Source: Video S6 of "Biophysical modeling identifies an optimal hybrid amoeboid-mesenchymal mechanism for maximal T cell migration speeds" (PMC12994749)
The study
The authors build a biophysical model of the movement of bleb-forming cells and film human CD8+ T cells in 3D packs of polyacrylamide-based microgel particles, either coated with type I collagen (COL1-LLS) or uncoated (inert LLS), to ask what role adhesion to the surroundings plays.

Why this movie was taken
It is one of two close-up time-lapses of a single T cell in the space between microgel particles, one per gel type. By the order of the videos this should be the collagen-coated gel, but no label in the frames confirms it; it could be the inert gel. The T cell was labelled with CellTracker Green CMFDA (green). The microgels were made with a rhodamine B monomer, so red is most likely the gel. Single panel, confocal z-stacks apparently shown as a 3D view. The printed clock runs from 0 to 118 min. The methods give 3 min intervals and 4 µm z-steps for the long-term assay; whether these apply here is unsure. No scale bar is visible.

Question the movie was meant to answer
How do the shape and position of a single T cell among microgel particles change over time, if at all?

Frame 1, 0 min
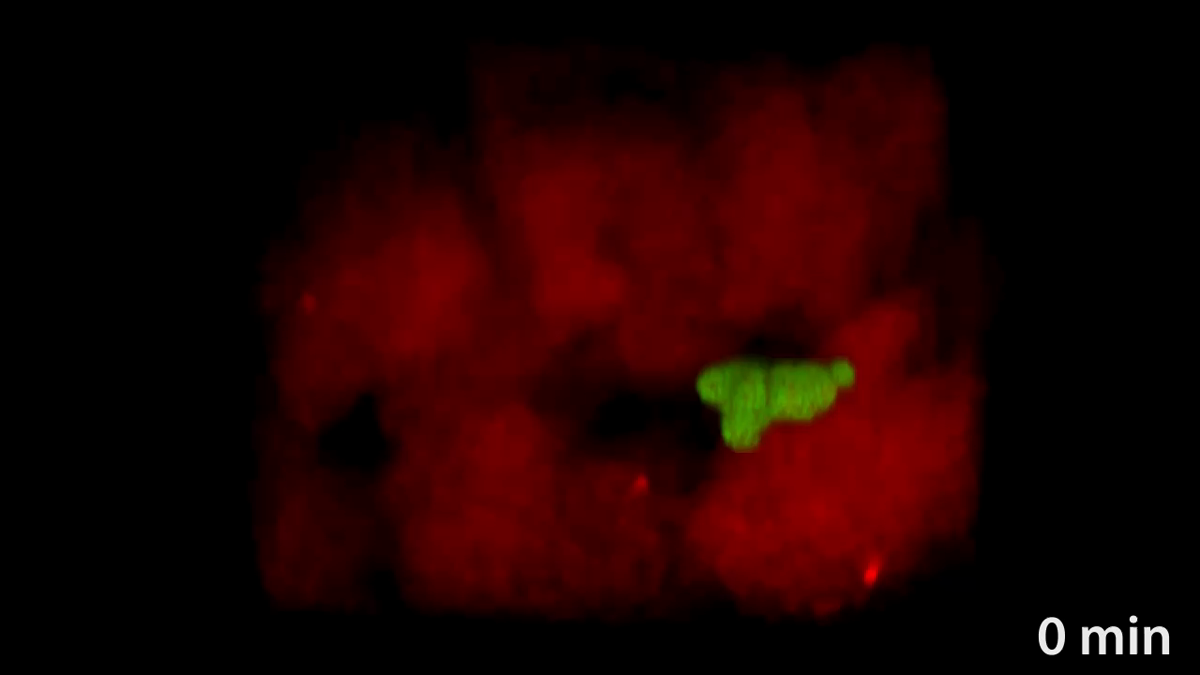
A human CD8+ T cell sits in the pore space of a pack of microgel particles, its cytoplasm filled with CellTracker Green CMFDA; the rhodamine-labelled masses around it are most likely the particles, and the dark gaps the fluid-filled space open to it. In bleb-forming cells generally, myosin II squeezes the actin cortex and raises internal pressure. Where the cortex tears or loosens from the membrane, cytoplasm pushes out a rounded bleb, which then regrows a cortex and retracts or is filled as the cell body follows. To turn such shape changes into travel, the cell needs grip, either from integrins binding a ligand such as collagen or from friction and pushing against confining walls. The experiment probes how much adhesion matters; I can't tell from this frame whether these particles carry collagen.

The cell is already far from spherical: blunt lobes extend along the pore and down beside a particle, a narrow constriction divides the body, and a small round knob caps one end. The knob could be a bleb, and the constriction a contractile ring or a squeeze between particles, but the dye reports volume rather than cortex, and two touching cells are not excluded. One frame cannot show direction or whether any lobe is growing.

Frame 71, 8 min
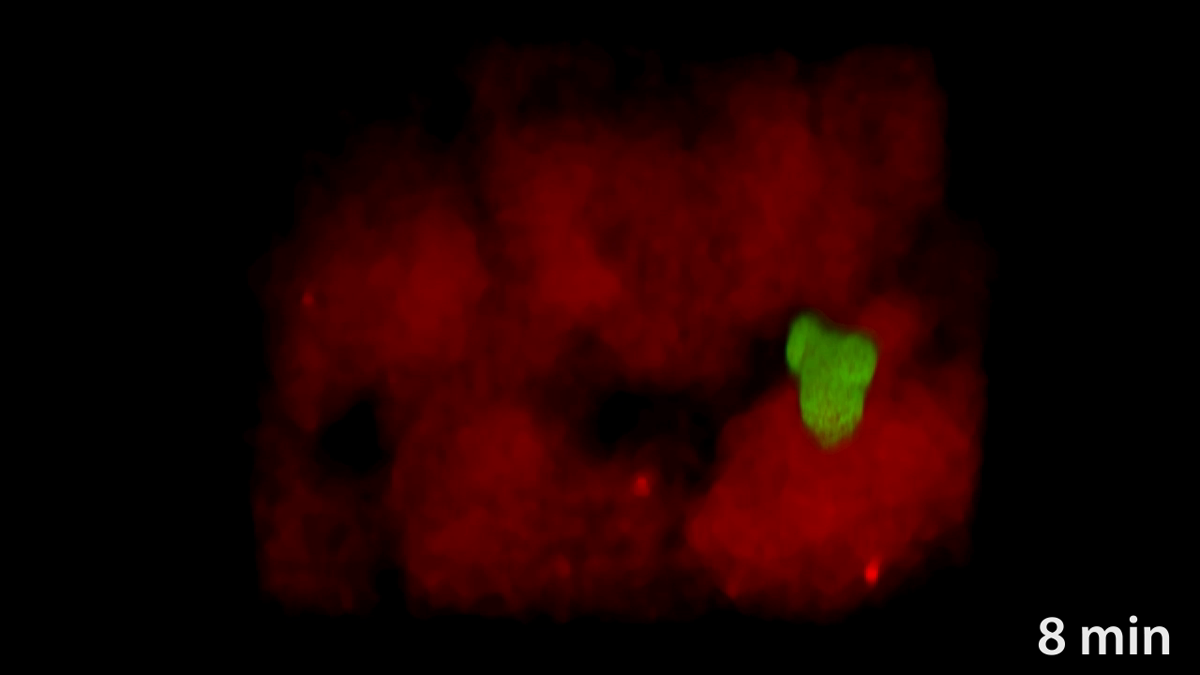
The T cell pulls in its lobes, rounds up, then pushes out new ones, shifting its body by roughly one cell width. Within the first 2 min or so the blunt lobes, knob and constriction merge into one smooth, elongated body, which favours a single cell over the two touching cells I left open. The end facing the large open pore then draws in steadily while the opposite end advances only slightly, so most of the shift comes from the rear catching up. The particles stay put, so the cell is moving relative to them, along the side of one particle.

By 6 min the cell is a compact ovoid; by 8 min two blunt lobes project from the end away from that particle. Myosin-driven cortical contraction probably drives the rounding, and the pressure could feed these bleb-like lobes, though actin-driven protrusions are possible. Whether the cell grips by integrins or by friction remains unresolved.

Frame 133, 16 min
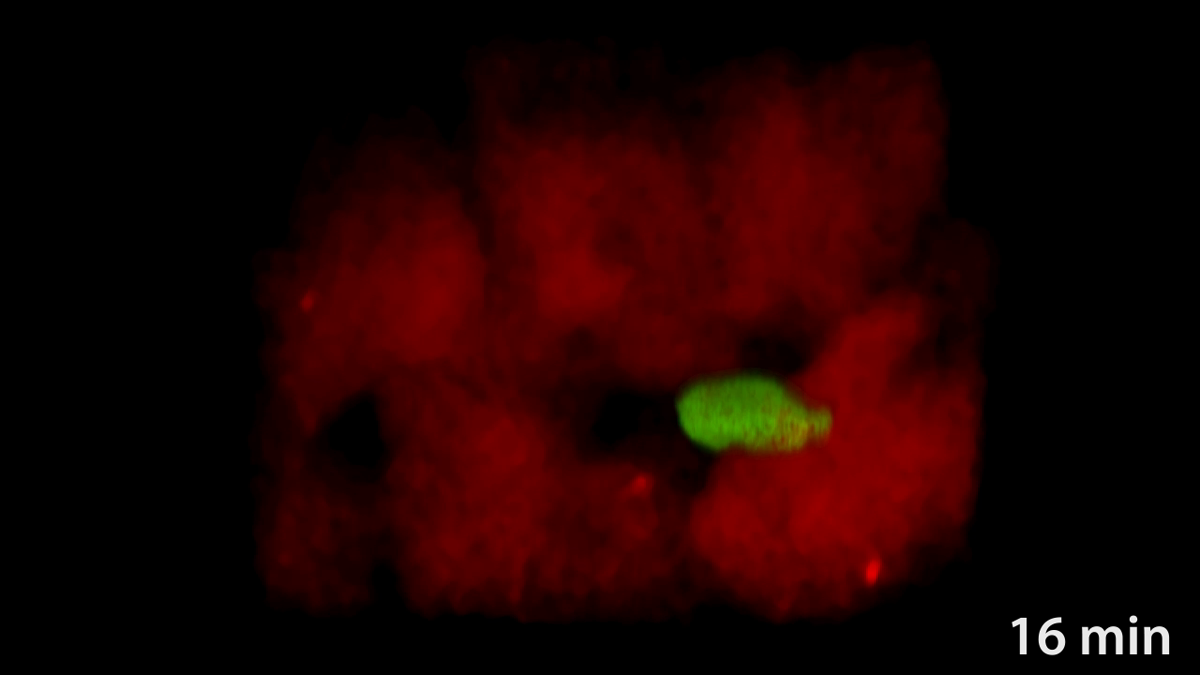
The T cell reverses, turning back toward the large open pore that its rear had been leaving, so its polarity was not fixed. By 10 min the two lobes have merged into one elongated body whose opposite end, over the particle, narrows to a point. At about 12 min a pointed bump toward the pore rounds into a small knob and is gone roughly a minute later as the body bulges on that side, consistent with a bleb filled by following cytoplasm, though it may simply have retracted.

The pointed end becomes a thin, knob-tipped tail, resembling the uropod of migrating T cells. Its tip stays nearly in place from 10 to 16 min while the body swings around it, down toward the pore, briefly back up and down again, then stretches into the pore with a blunt front. The tail is therefore probably held, by integrin adhesion, friction or wedging beside the particle; holding alone does not prove a collagen coating. Myosin contraction at the rear could be driving cytoplasm forward.

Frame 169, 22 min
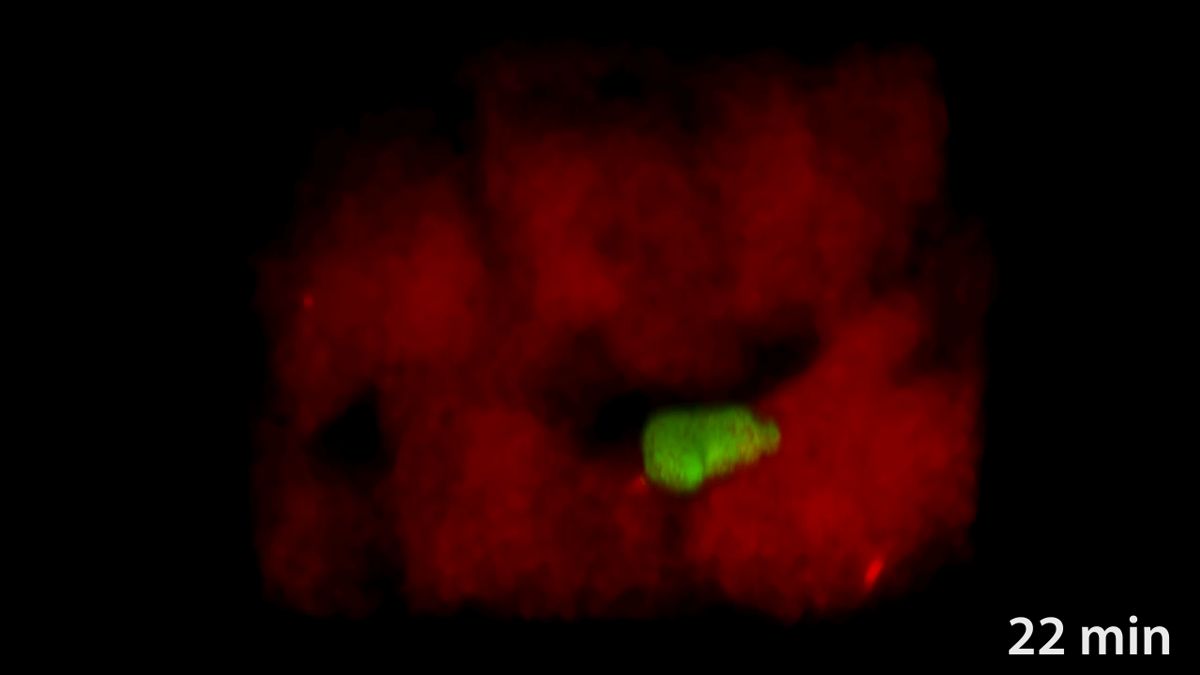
The T cell is tethered by its tail for most of this interval, then lets go and moves as a whole. From 16 to about 20 min its tail tip barely moves and the front makes no lasting advance, while cell volume appears to shuttle between a front and a rear compartment, each swelling as the other thins. Contraction on either side of a neck could pump cytoplasm to and fro. At 20 min a small knob buds beside the front and is soon gone, consistent with a bleb, and the neck then tightens into a sharp waist. A contractile ring, a pinch between particles or the nucleus passing through could each explain that waist.

By 22 min tail and front have both moved toward the pore by roughly a third of a cell length, past stationary particles. Vigorous shape change thus gave little travel until the rear released, which supports a held tail, though not whether integrins or friction held it. The tail knob persists throughout, more like a uropod than a transient bleb.

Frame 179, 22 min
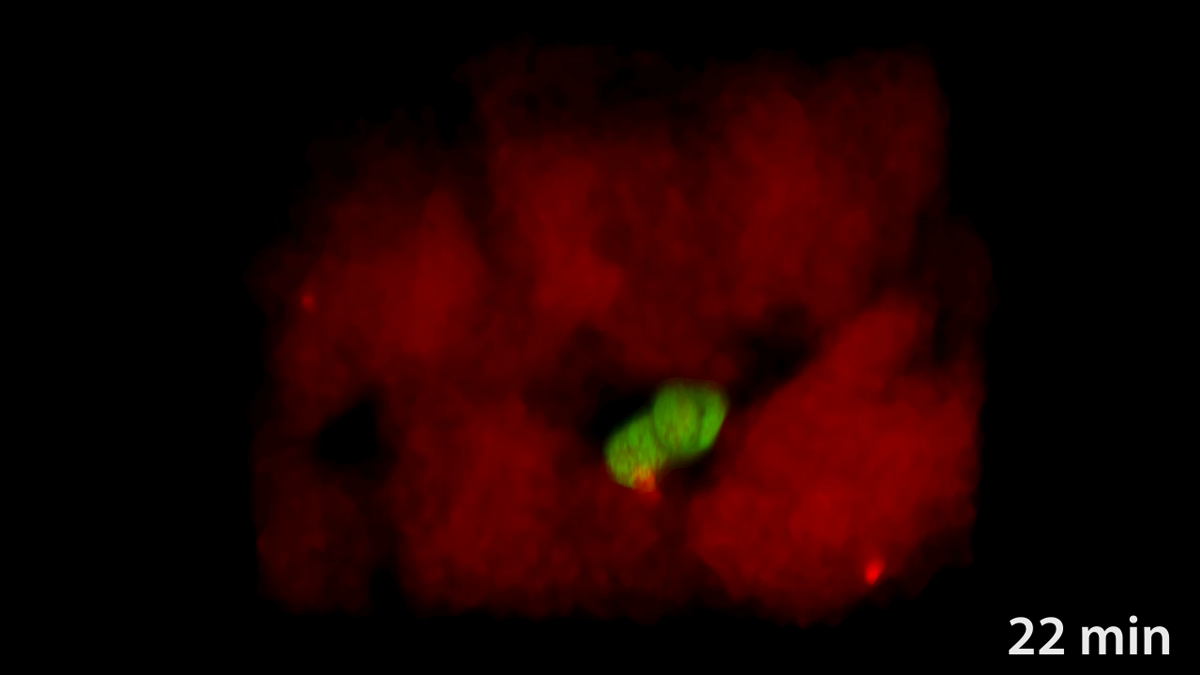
The T cell now brings its rear fully off the particle it had been trailing along. First it swells a rounded lobe into the pore beside its front, keeping a tapered tail. Then the rear draws in far more than the front advances, and the tail and its knob are absorbed into a compact, two-lobed body, probably by myosin contraction. Last, the cell lengthens again: the front edges onward over a bright speck of gel or debris, which it now touches, while the far end bulges and splits along a new cleft. The body ends up over a quarter of a cell length deeper in the pore, with open space where the tail lay.

The knob is therefore transient, if longer-lived than a typical bleb. The groove between lobes shifts with the cell past static particles, so if it is the same waist, a fixed pinch is less likely than a contractile ring or the nucleus. The clock reads 22 min throughout because it advances in 2 min steps; at the movie's steady playback the whole release takes only about 80 s. Detaching this fast shows any grip was readily reversible, not whether it was integrin-based.

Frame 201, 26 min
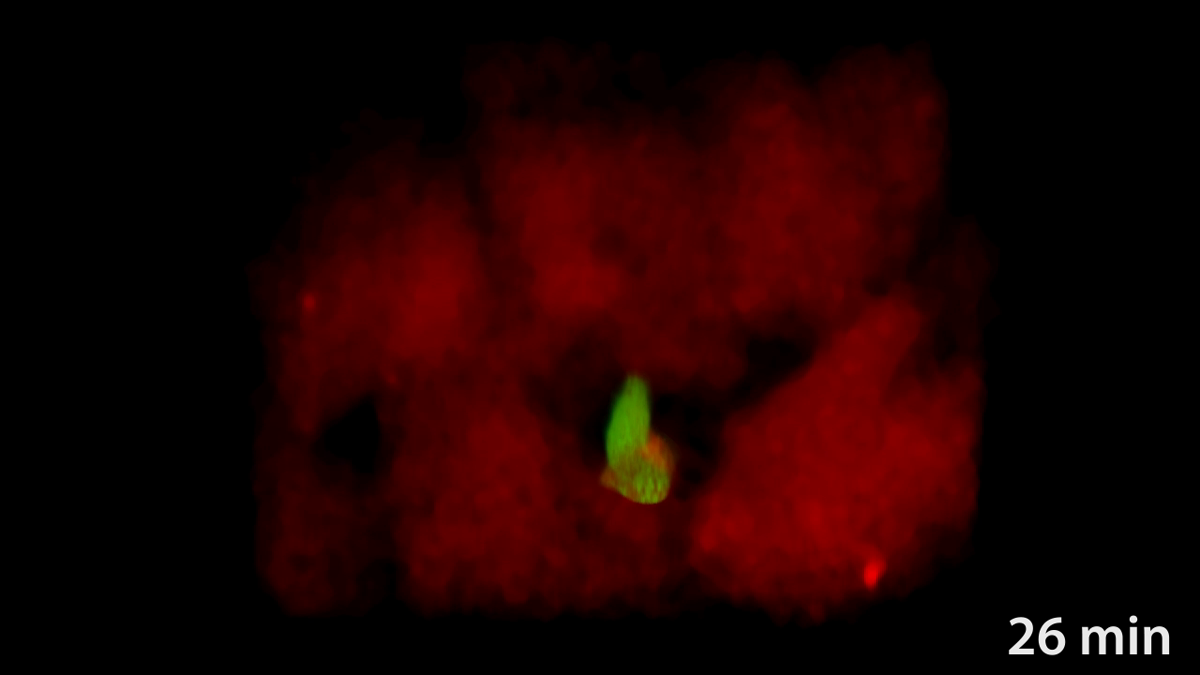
The T cell stops advancing along its axis, makes lobes on several sides at once, then repolarises across its old long axis. Early on, the front half pushes up a side lobe while the particle-facing end swells into a rounded knob. The knob is soon gone, consistent with a retracting bleb, and the side lobe merges back into a smoother, elongated body. Between the 24 and 26 min clock readings, within about half a minute, the particle-facing end vanishes from its old place and the cell stands nearly upright, tapered at one end and blunt at the other. Competing pressure-driven lobes with no dominant front would explain this, but so sudden a change also fits a swing in depth or a rigid pivot.

The body centre shifts about a quarter of a cell length toward the pore, mostly by losing the particle-facing end. The touched speck does not go with it: it rises slightly and ends on the particle-facing flank, so along the cell it passes from the front toward the rear. It is probably loose debris, carried back on a rearward-flowing cortex or simply left behind as the cell slides past; neither shows adhesion to collagen.

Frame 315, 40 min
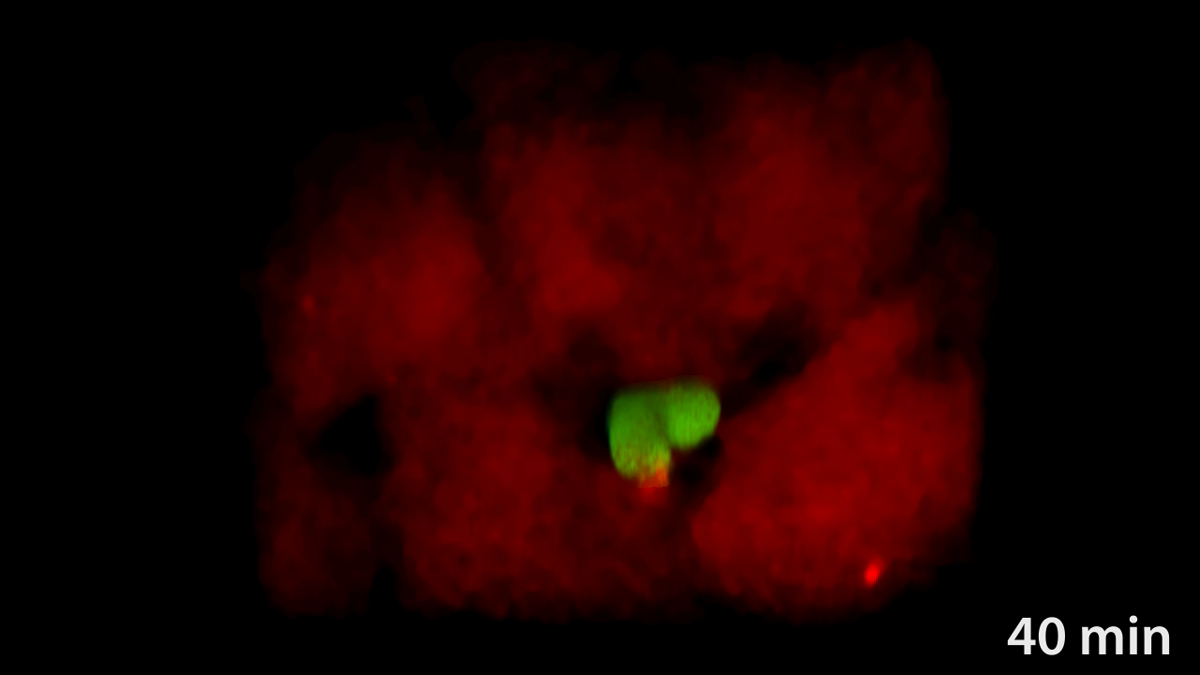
The T cell spends about ten minutes changing shape almost on the spot, then throws out one large lobe. Between 26 and 28 min it abandons its upright axis and becomes a broad two-lobed body. By 30 min three blunt projections compete, separated by a deep notch. They resolve into a rounded body with a side knob, which is absorbed before a lobe reaches toward the neighbouring large particle at about 36 min and is withdrawn within about a minute. A knob returns on the opposite side at 38 min. Pressure-driven lobes at rival sites probably pull against one another, so their displacements largely cancel.

The cell's outline is only about 60% of its earlier area here and its lower edge is often straight, so part of it probably lies end-on, behind gel or flattened against a particle. Between 38 and 40 min the knob disappears and a wide lobe reaches about half a cell length toward the large particle, while the opposite edge follows by less. Cytoplasm flowing into one dominant bleb could explain this, but the apparent enlargement suggests that the cell also turned in depth. The debris shifts slightly yet stays against the cell throughout, so it is probably stuck to it or trapped beside it; neither reveals integrin adhesion to the particles.

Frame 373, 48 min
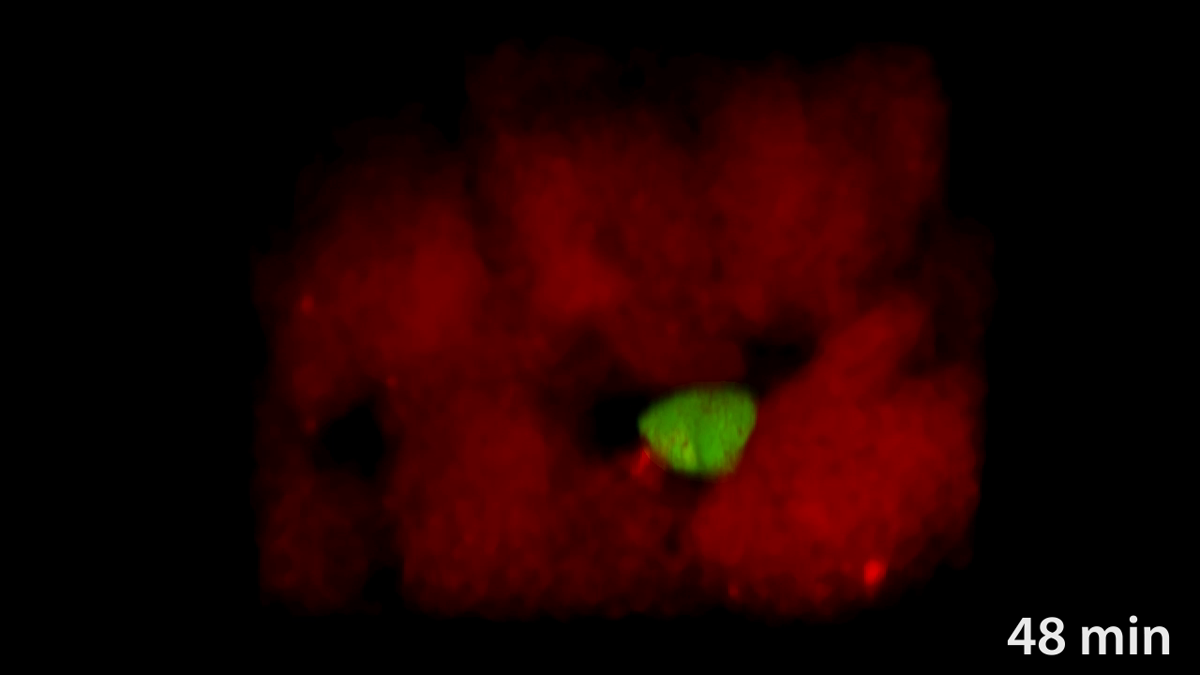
The T cell first draws its body up to its broad lobe, then makes a second push along the neighbouring large particle. From 40 to 44 min the lobe's leading edge holds its place while the opposite side draws in, so the body closes against the lobe across a narrowing cleft and the cell becomes a compact ovoid. The lobe thus gave a modest lasting gain, as expected if a bleb has a hold and is then filled by following cytoplasm, although some of the change may be rotation in depth.

A tiny knob then appears on the particle-facing side, followed at 46 min by a thin point that swells into a lobe. The point is too sharp for a typical bleb, so it may be actin-driven, a spot held at the particle, or the edge of a lobe seen obliquely. By 48 min a large lobe lies along the particle, joined by a narrow neck. The rear then draws in and cell volume fills the front, probably by myosin contraction, leaving the cell about a third of its length further on than at 40 min. The debris lags at the rear rather than travelling along, so any attachment to it is loose. Apparent contact with the particle could reflect pushing, friction or integrins.

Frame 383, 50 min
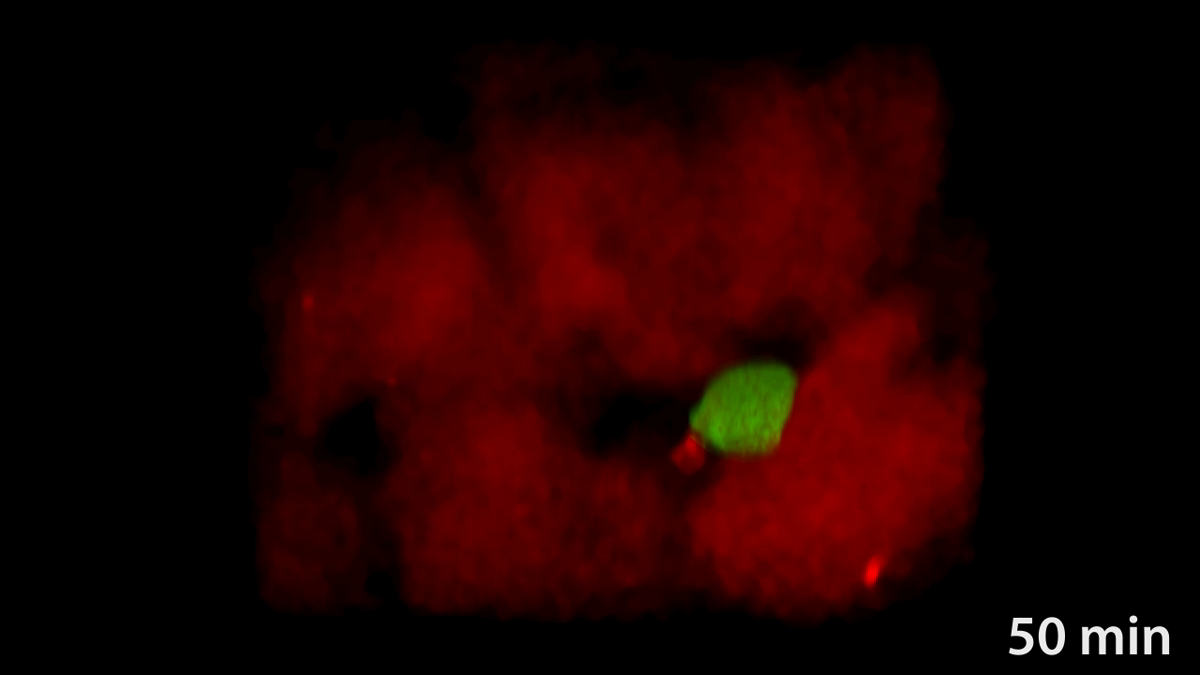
The T cell keeps its direction and advances along the flank of the large particle toward a narrow gap between particles. The rear draws in first as the cell tilts and elongates, with a blunt tip pointing at the gap and a lobe briefly hanging below. That lobe and the cleft then merge into the body, a small shoulder swells on the particle-facing side and is smoothed away, consistent with a bleb, and the cell ends as a compact ovoid. Its body has moved by about 0.4 of its length past stationary particles. Unlike the earlier rival lobes, this displacement adds to the previous one, probably because rear contraction now feeds one front; rotation in depth may account for some of the tilt.

The debris now follows close behind, so my view that it merely lagged needs correcting: a trailing object cannot be pushed, so it is probably towed by a membrane attachment, or drawn along by fluid. This sticking says nothing about whether the cell grips the particle by integrins, friction or confinement.

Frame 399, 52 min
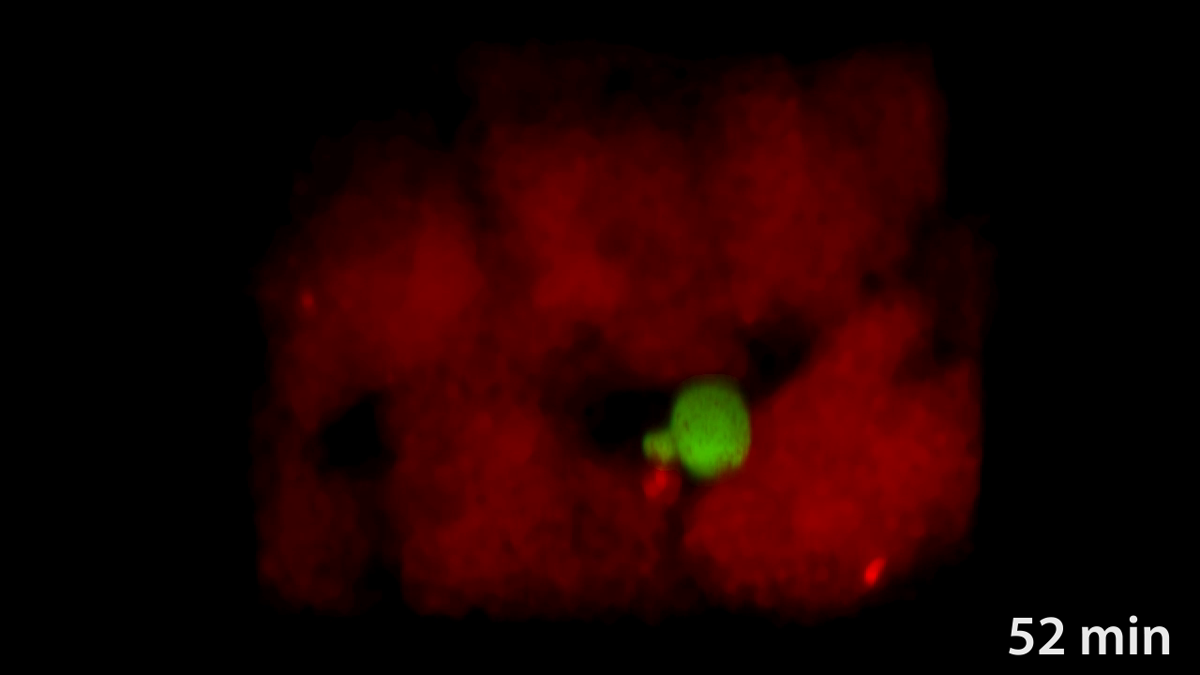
The T cell gives up its advance into the narrow gap and backs toward the large open pore, so its polarity has flipped again and I was too quick to see one front taking over. The end at the gap draws in first, reopening fluid space there, and the body rounds from a tilted ovoid to a near-sphere, displaced by nearly half its length past stationary particles. A small bulge low on the particle-facing side is smoothed away along the way.

Meanwhile the nub on the former rear persists and then enlarges late into a round knob on a short neck. Cortical contraction probably rounds the body and inflates this knob like a bleb, though it could be a uropod remnant. The debris keeps station beside the knob as the cell reverses, which favours a membrane attachment there over fluid drag. The easy retreat suggests any hold at the gap was weak or brief, without showing whether integrins were involved.

